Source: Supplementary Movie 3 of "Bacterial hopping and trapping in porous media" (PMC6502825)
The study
The authors mix motile Escherichia coli at low concentration into transparent, jammed packings of hydrogel particles (about 10 µm in diameter) swollen in liquid LB medium. The cells swim in the pores between particles. The authors film single cells by confocal microscopy to learn how a three-dimensional porous medium affects swimming, compared with swimming in open liquid.

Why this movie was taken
It is a duplicate of an experiment in which the flagella are imaged as well as the cell body. The E. coli (strain W3110) make GFP throughout the cytoplasm, so the cell body is green; the flagella are stained with an Alexa Fluor dye and shown in magenta. The medium has a characteristic pore size of 2.5 µm. The hydrogel particles are not labelled. Single panel, 30 frames, with a printed clock running from 0.00 to 2.00 s, or about 0.07 s per frame. Scale bar 5 µm.

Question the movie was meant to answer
How are the flagella arranged, and how do the cell body's position and orientation change, while a bacterium is in the pore space?

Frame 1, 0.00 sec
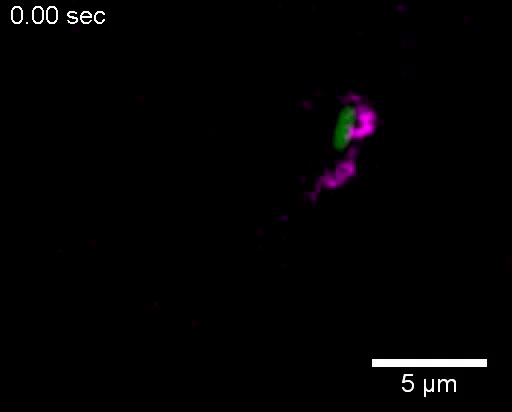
A single E. coli sits in the liquid pore space between unlabelled hydrogel grains, its rod outlined by cytoplasmic GFP and its flagella by the Alexa dye. Several helical filaments normally sprout from the sides and ends of the body, each turned by a rotary motor driven by the proton motive force. In open liquid, counterclockwise rotation winds the filaments into one bundle that pushes the cell along its long axis (a run). When one or more motors reverse to clockwise, filaments leave the bundle and the cell reorients (a tumble). Here the pores average 2.5 µm, little more than the length of the body and shorter than a typical flagellum, so the experiment asks whether a cell can still bundle, move and turn when walls are this close.

At the start the flagella do not form a single tail aligned with the roughly 2 µm body. One dense group curls against its flank near one end, and a separate wavy strand reaches about 2–3 µm beyond the opposite pole. This suggests an unbundled or partly bundled state, probably with filaments bent or held by nearby grains. A thin optical section could hide connecting filaments, and one frame cannot show whether the motors are turning or the cell is trapped.

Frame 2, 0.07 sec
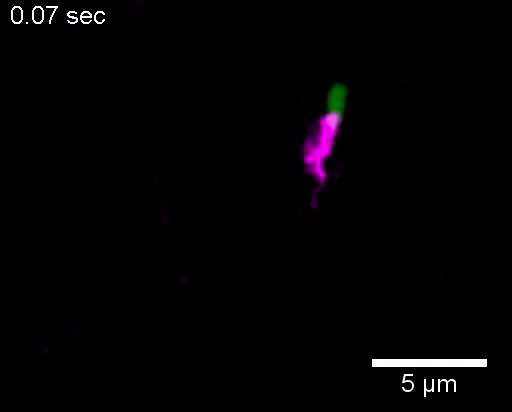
The cell is pulling its flagella together behind one pole and has begun to move, as in the start of a run. The group that curled against its flank is gone from there, and the filaments now form a dense tail about 3 µm long from the rear pole, with a fainter tip. The body has shifted about 1 µm away from this tail with little change in tilt. Roughly 15 µm/s over this single step is within the range for swimming E. coli and too fast for diffusion.

Motors probably turning counterclockwise, at roughly 100 turns per second in open liquid, would have time for several turns between frames, enough for hydrodynamic coupling to wrap filaments together. The tail is still frayed, with a strand splayed to one side, so bundling is probably incomplete or hindered by a grain. The body also moved partly sideways, perhaps guided by a wall. This argues against the cell being firmly trapped at the start.

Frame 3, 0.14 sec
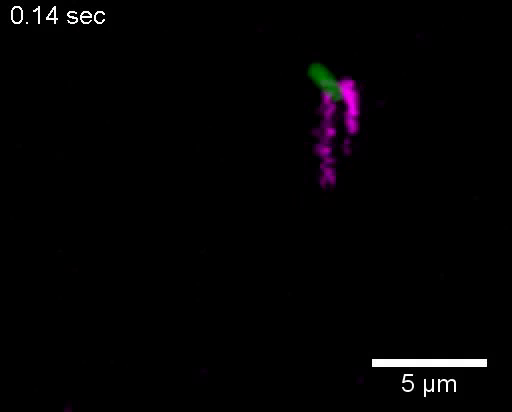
The cell keeps moving but turns sharply as its single tail splits into two flagellar groups. One group, wavy and about 4 µm long, trails from the flank; a denser one, about 2.5 µm long with a faint tip, arises at the rear pole. They lie nearly parallel, roughly 1 µm apart, both pointing backward. The body has advanced about 1 µm more, again near 15 µm/s, while its leading pole swung some 45–50°, so the rod now sits oblique to its filaments.

One or more motors may have switched to clockwise, loosening the bundle and starting a tumble. Equally, a grain could have deflected the front pole, or two bundles pushing off-axis could have twisted the body without any reversal. Both groups still trailing and the continued advance fit some counterclockwise thrust persisting. Flexible hooks, which join motor to filament, would let the body pivot this way. The strand's zigzag may be helical turns, or rotation during the scan.

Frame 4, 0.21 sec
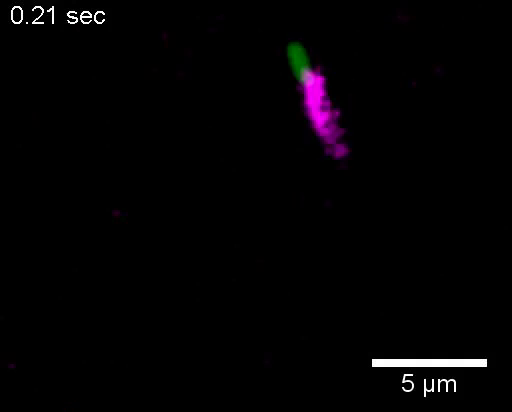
The cell gathers its two flagellar groups back into one bundle and lines up with it, the arrangement expected of a run. A single tail about 4 µm long now trails from the rear pole, nearly coaxial with the body. It is dense near the cell and frayed and fainter toward the tip, where fewer filaments may reach or some leave the focal plane. The body has advanced about 1.4 µm, near 20 µm/s, roughly along the direction it pointed in the last frame, while its axis swung back some 20°.

The rear pole moved farther sideways than the front, as if the tail and body were pulled into line by the merged thrust, perhaps with a pore wall guiding them. The split therefore lasted about a tenth of a second, comparable to a tumble in open liquid. Continued advance throughout, however, also fits a brief loosening around a grain without motor reversal. The filaments can still bundle in this pore space.

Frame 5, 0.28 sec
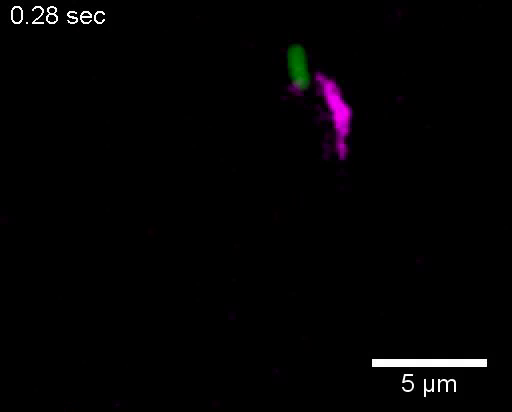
The cell has stopped, and its flagella no longer form a tail in line with the body. The swim that opened the movie therefore lasted about 0.2 s and covered about 3.5 µm, little more than one pore width. The body shifts only about 0.15 µm, slightly backward, compared with 1.4 µm forward in the previous step, and turns roughly 10°. The main flagellar group, nearly 4 µm long, still trails behind the rear pole, but it now lies more than 1 µm to one side of the body's axis and bends midway along its length. A faint tuft remains at the rear pole, pointing to the other side, with weak strands between the two.

The group's far tip hardly moved while its near end swung sideways, so the tip may be held by a grain. The front pole may have met a wall, leaving continued thrust to push the bundle off axis; clockwise reversal of some motors could also have loosened it. The gap is probably filament bases outside the focal plane, rather than broken flagella. The halt alone cannot separate a tumble from trapping.

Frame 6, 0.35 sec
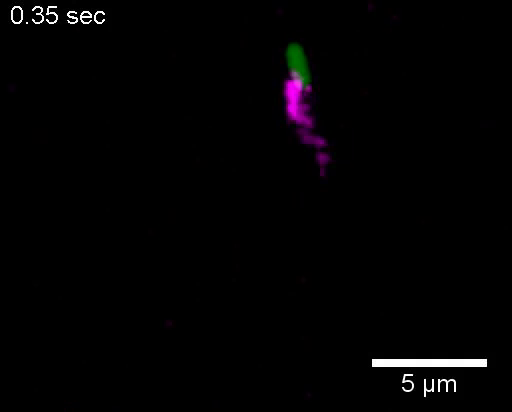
The cell stays in place while its flagella rearrange around it, so the motors are probably still turning even though the body is held. The body shifts only about 0.1 µm and turns by perhaps 5°. Most of the flagellar signal, however, has crossed from one side of the rear half to the other. A dense group about 2 µm long now overlaps the rear pole, where only a faint tuft lay before, and a thinner zigzag strand continues to about 4 µm behind the pole. Some of this switch could be filaments entering or leaving the focal plane.

The far tip also moved roughly 1 µm, which weakens the earlier idea that a grain held it. Filaments are behind the cell again, yet it does not advance. Either a wall blocks the front pole, or the filaments are too loosely bundled, perhaps with some motors clockwise, to push coherently. A pause of about 0.14 s is still within the length of an ordinary tumble, so trapping is not yet established.

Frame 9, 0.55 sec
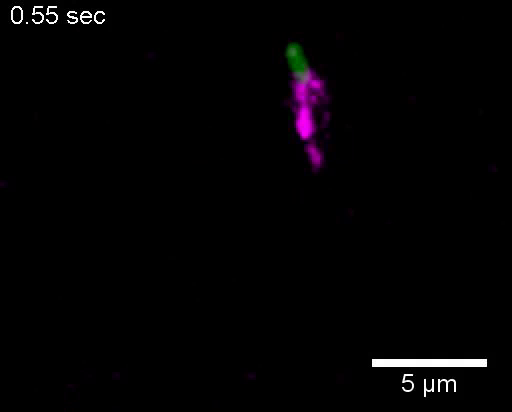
The cell is now probably trapped rather than simply tumbling: its flagella keep reshaping while the body stays put. The front pole has moved less than about 0.1 µm and the axis only a few degrees. The standstill, counted from the halt at 0.28 s, has reached nearly 0.3 s, longer than a typical tumble of 0.1–0.2 s in open liquid.

Around 0.41 s the filaments drew into a dense, nearly coaxial tail, yet the cell did not advance. This favours a grain blocking the front pole over loose bundling as the cause of the halt. The tail then separated into a tuft at the rear pole and a distal strand. Now a central bundle reaches about 4 µm back, with a frayed strand splayed to the other flank. Such changes within 0.07 s suggest the motors are still turning. Some may have reversed to clockwise, but crowding by the walls or filaments crossing the focal plane could look similar. So far the unbundling has not turned the body enough to free it.

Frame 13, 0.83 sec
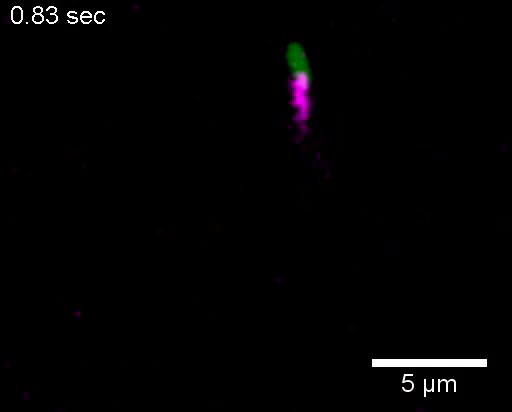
The cell remains trapped while the tail of flagella behind it splits lengthwise and closes again without freeing it. By 0.62 s the filaments had separated into two groups, one on each side of the rear pole and up to 1.3 µm apart, leaving that pole almost bare. They stayed split at 0.69 s, converging toward their tips, began to merge at 0.76 s and now form one compact tail in line with the body. Both groups kept trailing backward and no filaments appeared beside the front half, so this is a partial opening of one tail rather than a scattering of filaments around the cell. Meanwhile the front pole stayed within about 0.1 µm and the axis turned only a few degrees, so the standstill has reached about 0.55 s.

The split lasted roughly 0.2 s, about as long as a tumble in open liquid. A brief clockwise reversal of one or a few motors is possible, but rotation direction is not visible, and a loosely wound bundle cut by the optical section could also look split. Closing again without advance strengthens the case for a blocked front pole. The dense tail is now about 2 µm long with a much fainter tip, and the flagellar signal in focus has halved since 0.69 s, so the filaments probably tilt partly out of the plane rather than having shortened.

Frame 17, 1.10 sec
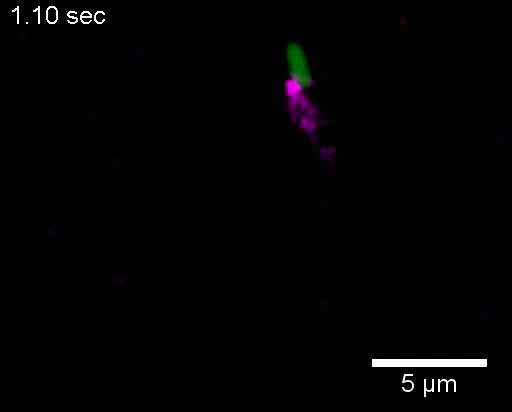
The tail behind the trapped cell opens and partly closes a second time, and the cell again gains no freedom. The tail thinned by 0.90 s, when the flagellar signal in focus was only about a third of that at 0.69 s. It opened into two strands at 0.97 s and was most ragged at 1.03 s, when one strand bowed about 0.7 µm from the other. By 1.10 s the strands had largely closed into a loose tail reaching nearly 4 µm back, its base beside the rear pole rather than centred on it. Throughout, the filaments in view trailed from the rear half of the body, the front pole stayed within about 0.1 µm and the axis turned by only a few degrees, so the halt now exceeds 0.8 s.

Opening and closing within about 0.15 s could come from brief clockwise reversal of one or more motors. Equally, counterclockwise thrust against a blocked body could buckle the bundle at its flexible hooks, and filaments shifting through focus explain at least part of the thinning. Either way, the flagella have room to splay, but the body is probably too tightly confined for this to turn it.

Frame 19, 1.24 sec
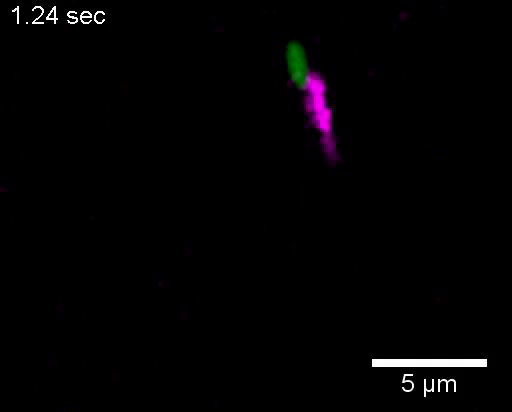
The trapped cell rebuilds its tightest bundle for several frames, yet still does not advance. At 1.17 s the filaments had fanned into two frayed strands roughly 0.8 µm apart. By 1.24 s they form one dense tail about 4 µm long, lying nearly parallel to the body but about half a micron off its axis. The partial closure at 1.10 s was therefore short-lived, and the tail stayed loose for about a quarter of a second in all.

The tail's base has crossed from one flank of the rear pole to the other. Filaments may have swept round the pole as they wound together, or the body may have rolled about its long axis against motor torque, which the uniform GFP would hide. A coherent bundle suggests mostly counterclockwise rotation, and off-axis thrust should twist a free body. Instead the axis turns only about 2° and the front pole stays within about 0.1 µm, so nearby walls probably resist both thrust and torque. The halt now approaches 1 s.

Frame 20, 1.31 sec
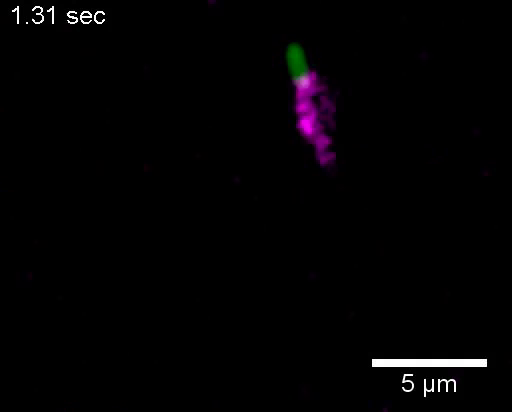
The trapped cell loosens the tight bundle it had just formed, so that bundle held for less than about 0.14 s. The main strand now springs from the rear pole itself, with its middle about 0.6 µm closer to the body's axis. A faint second strand splays nearly 1 µm to the flank where the whole bundle lay before. The two meet near the base and toward the far end, and the tip has shifted only about 0.25 µm, so the loosening is mostly in the middle.

One or a few motors may have switched to clockwise and released their filaments, but a bundle pushing against a blocked body could also bulge this way. The base has moved back within one frame. A body rolling against its flagella, typically 10–20 turns per second in open liquid, could do this, and is too fast to follow here.

The front pole stays within about 0.1 µm and the axis within a few degrees, so the halt now exceeds 1 s. The rear pole looks shorter because filaments overlie it.

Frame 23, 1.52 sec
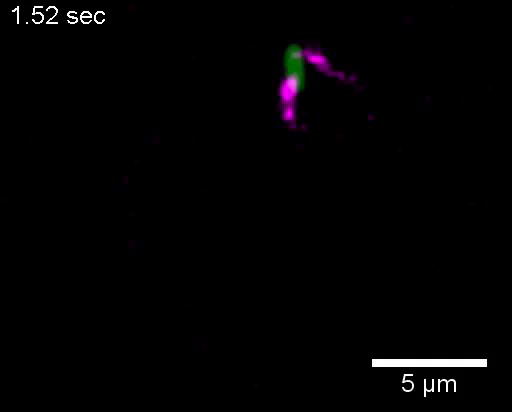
The trapped cell now unbundles more fully than at any time during the halt, and filaments appear beside the front half of the body, where almost none lay before. At 1.38 s two strands ran from either side of the rear pole, about 1 µm apart at mid-length but still joined toward their tips. By 1.45 s the tips had also parted. Now one group about 2 µm long leaves the rear pole, while another, about 3 µm long, springs from beside the front pole, 60–70° away from it.

The second group's base cannot have migrated, since motors are anchored in the envelope. These filaments were probably rooted nearer the front pole and folded back along the body, partly out of focus, until they swung out. Clockwise reversal of several motors could do this: in soft agar, filaments flip from one side of the cell to the other after such a switch [PMC5703839]. However, jammed E. coli that cannot switch their motors also unbundle and roll their filaments toward the front of the body [PMC7326100], so motor reversal is not established here.

The halt exceeds 1.2 s. The front pole still stays within about 0.1 µm, but the axis has turned roughly 10°, so the sideways filaments may be starting to reorient the body.

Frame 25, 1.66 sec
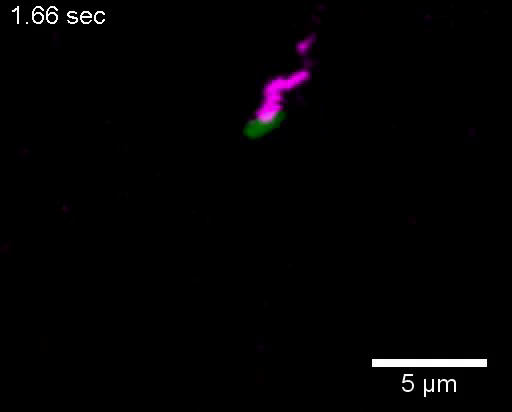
The cell escapes by backing out of its trap: its flagella gather toward the old front, rebundle there and push it away about 135° from the direction it faced while trapped. At 1.59 s the body is still in place, ending a halt of about 1.3 s, but has turned some 15°. The flagellar signal in focus has dropped to about a fifth, and most of what remains lies along the old front half, so most filaments were probably sweeping past the body out of focus. By 1.66 s the body has moved about 2.7 µm and turned a further 50–55°, with the old rear pole probably leading.

Leaving backward supports a blocked front pole, with wide unbundling letting the filaments fold over to the other end. Cells of this strain stuck to a surface also escape by reversing without turning the body [PMC7522084]. Motor reversal may have caused the unbundling, but it is not required: E. coli unable to switch reverse out of jams by rolling their filaments to the other end [PMC7326100].

The bundle trails 4–5 µm, kinked and oblique to the body, with its base still on the flank rather than at the pole, so the filaments may not have finished folding over. The apparent 40 µm/s, twice the earlier speed, may include elastic release from confinement.

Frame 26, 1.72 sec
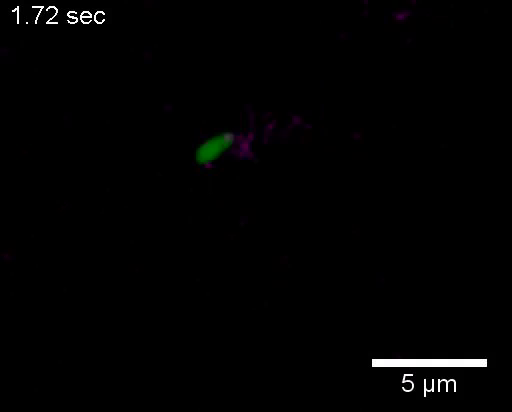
The freed cell is now on a genuine run, swimming away from the trap with its flagella behind it. It covers about 2.4 µm, near 35 µm/s, close to the direction its body axis pointed in the last frame. The axis turns only about 10°, and the same pole appears to lead.

Elastic release, which I suggested earlier, now looks unlikely as the main cause of the speed. At this scale a bacterium stops almost at once when thrust ends, and a recoiling grain could push only while in contact. Flagellar thrust is probably sustaining the movement, at the fast end for E. coli.

The kinked, oblique tail has given way to faint patches reaching about 3.5 µm behind the rear pole, roughly back along the path. The filaments have probably swung into line but lie mostly out of focus, so how tightly they are bundled cannot be judged. Steady, nearly coaxial advance favours a working bundle, with most motors turning counterclockwise and open pore space ahead.

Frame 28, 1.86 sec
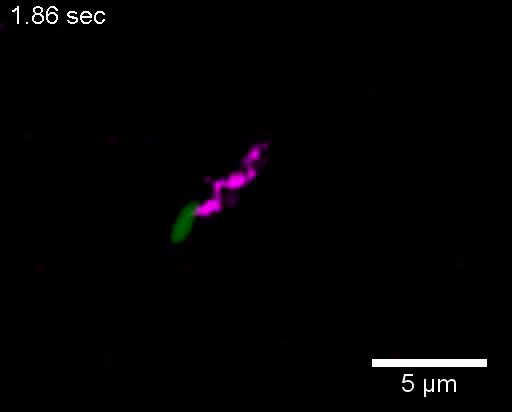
The freed cell keeps swimming, and its run bends past an obstacle or a brief loosening of the flagella without ending in a new trap. By 1.79 s it slows to about 18 µm/s and moves well off its previous axis, while the body turns about 20° and faint filaments spread over roughly 1 µm around the rear pole. It then recovers to about 33 µm/s, travelling almost exactly along its new axis with the same pole leading.

A grain probably deflected the leading pole, though one motor briefly turning clockwise could also loosen the bundle and cause this turn.

The flagella now form a single tail about 4.4 µm long, joined near the rear pole and some 15–20° oblique to the body. This supports the working bundle that the previous frame could only suggest. Its zigzag repeats every 1.6–2.1 µm. That is shorter than the 3.0 µm pitch of normal filaments in this strain by electron microscopy, but longer than the 1.3 µm of curly ones [PMC7522084], so tilt or rotation during the scan probably distorts a normal helix, and the shape cannot settle which way the motors turn.

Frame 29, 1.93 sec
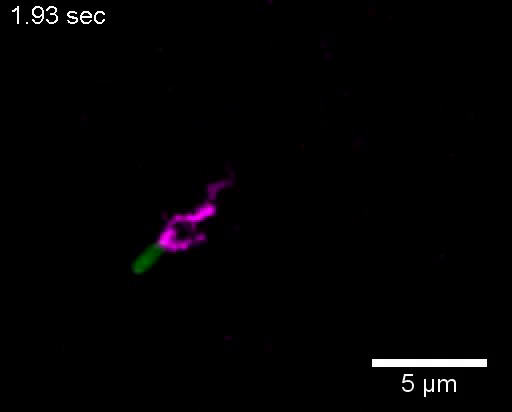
The freed cell continues its run and swings into line with its own tail, even though the flagella are not wound into one tidy bundle. It covers about 2.3 µm, near 32 µm/s, so speed is essentially unchanged. The body turns roughly 20°, which removes the obliquity of the last frame, while the tail keeps almost the same direction and the cell travels along it. The bundle's thrust therefore probably sets the heading, with the body pivoting on its flexible hooks; a grain touching the leading pole could also have helped turn it.

The filaments part just behind the rear pole. One strand reaches about 4.5 µm back, and a shorter one, about 2 µm, splays nearly 1 µm to the side. A motor may have switched to clockwise and released a filament, but loose winding or rotation during the scan could look similar. Unlike the splaying in the trap, this does not interrupt progress: enough filaments still push coherently, and no wall blocks the leading pole.

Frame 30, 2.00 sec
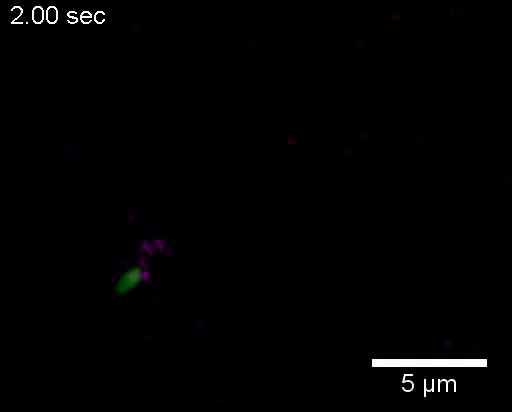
The cell is still running at the end of the movie, but its progress in the focal plane has slowed. It advances about 1.3 µm, near 18 µm/s compared with 32 µm/s in the previous step, along an almost unchanged axis with the same pole leading.

The long strand and its splayed partner have given way to faint patches within about 2 µm of the rear pole. The filaments have probably moved out of focus rather than been lost. The leading end also looks more tapered, so the cell may be tilting into a pore that leaves the plane, which would make it seem slower than it is. Alternatively, a grain or further loosening of the bundle may be reducing its speed; one step cannot tell whether a new trap is beginning.

Since leaving the trap the cell has covered roughly 12 µm, several pore widths, in 0.4 s, after a halt of about 1.3 s. In this cell, wide unbundling came just before escape, and rebundling at the opposite end accompanied it.

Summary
E. coli swims when rotary motors turn its helical flagella counterclockwise and wind them into a bundle. Known work shows that clockwise reversal of some motors loosens the bundle and usually reorients the cell. This cell began with splayed flagella, gathered them from 0.07 s, and advanced about 3.5 µm at 15–20 µm/s, with a brief split at 0.14 s. From 0.28 to 1.59 s it was trapped, probably with its front pole against a grain. Until 1.45 s its flagella stayed gathered behind the rear half of the body as one tail, which repeatedly frayed, split lengthwise and closed while the body stayed almost fixed. Tight bundles near 0.41, 0.83 and 1.24 s did not move it. At 1.52 s filaments appeared beside the front pole, and the body began to turn. By 1.66 s a bundle trailed from what was probably the old front, and the cell left about 135° from its trapped heading. It then travelled roughly 12 µm, mostly at 18–35 µm/s, until 2.00 s.

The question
The movie answers this clearly for one cell, but only partly for the mechanism. For most of the halt the flagella remain a rear tail, tight (0.41, 0.83, 1.24 s) or loosened into strands up to about 1.3 µm apart (0.62–0.69, 0.97–1.17, 1.38–1.45 s). Almost no flagellar signal lies beside the front half, the body shifts about 0.1 µm and it turns only a few degrees. The cell leaves only after a different, wider unbundling. At 1.52 s about a quarter of the visible signal lies beside the front half, at 1.59 s most of what little remains in focus does, and displacement follows by 1.66 s. During transit the body advances roughly along its axis with flagella behind, although the bundle can be frayed (1.93 s). Motor direction, grain contacts and out-of-focus filaments are not visible. Loosening of the tail was not sufficient for escape, whereas moving filaments to the other end accompanied it; one cell cannot show whether this is necessary.

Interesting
First, the cell probably exchanged its leading pole by rebundling at the opposite end. This could allow exit from a dead end without a full turn of the body. I am fairly confident, because flagella were near both poles at 1.52 s and a second cell in the paper's Movie 2 does the same: its filaments stay along the rear and flank for about 16 s, then gather at the other end, and it leaves with the old rear pole first. The same strain also reverses without turning its body after sticking to a surface [PMC7522084]. The uniform GFP does not mark pole identity, so a labelled pole and faster volumetric imaging would test it.

Second, the cause of unbundling is open. Motor switching could loosen the tail and flip filaments over, as seen after clockwise switches in soft agar [PMC5703839]. Yet jammed ΔcheY cells, which cannot switch, also unbundle and reverse in swarms and in bulk-grown cultures, by filaments rolling near a surface [PMC7326100]. I do not favour either explanation on this evidence. Filming ΔcheY cells in these packings would show whether trapped cells can escape without switching, and how long it takes.

Third, the cell often swam faster after escape (30–35 µm/s) than before trapping (15–20 µm/s). The earlier speed matches runs of this strain in open liquid, 18 ± 7 µm/s [PMC7522084]; the later one is well above it. Local pore geometry, motion out of the plane or changed bundling could explain this. Confidence in a physiological change is low. Three-dimensional tracking of many escapes, with the grains labelled, would separate these explanations.

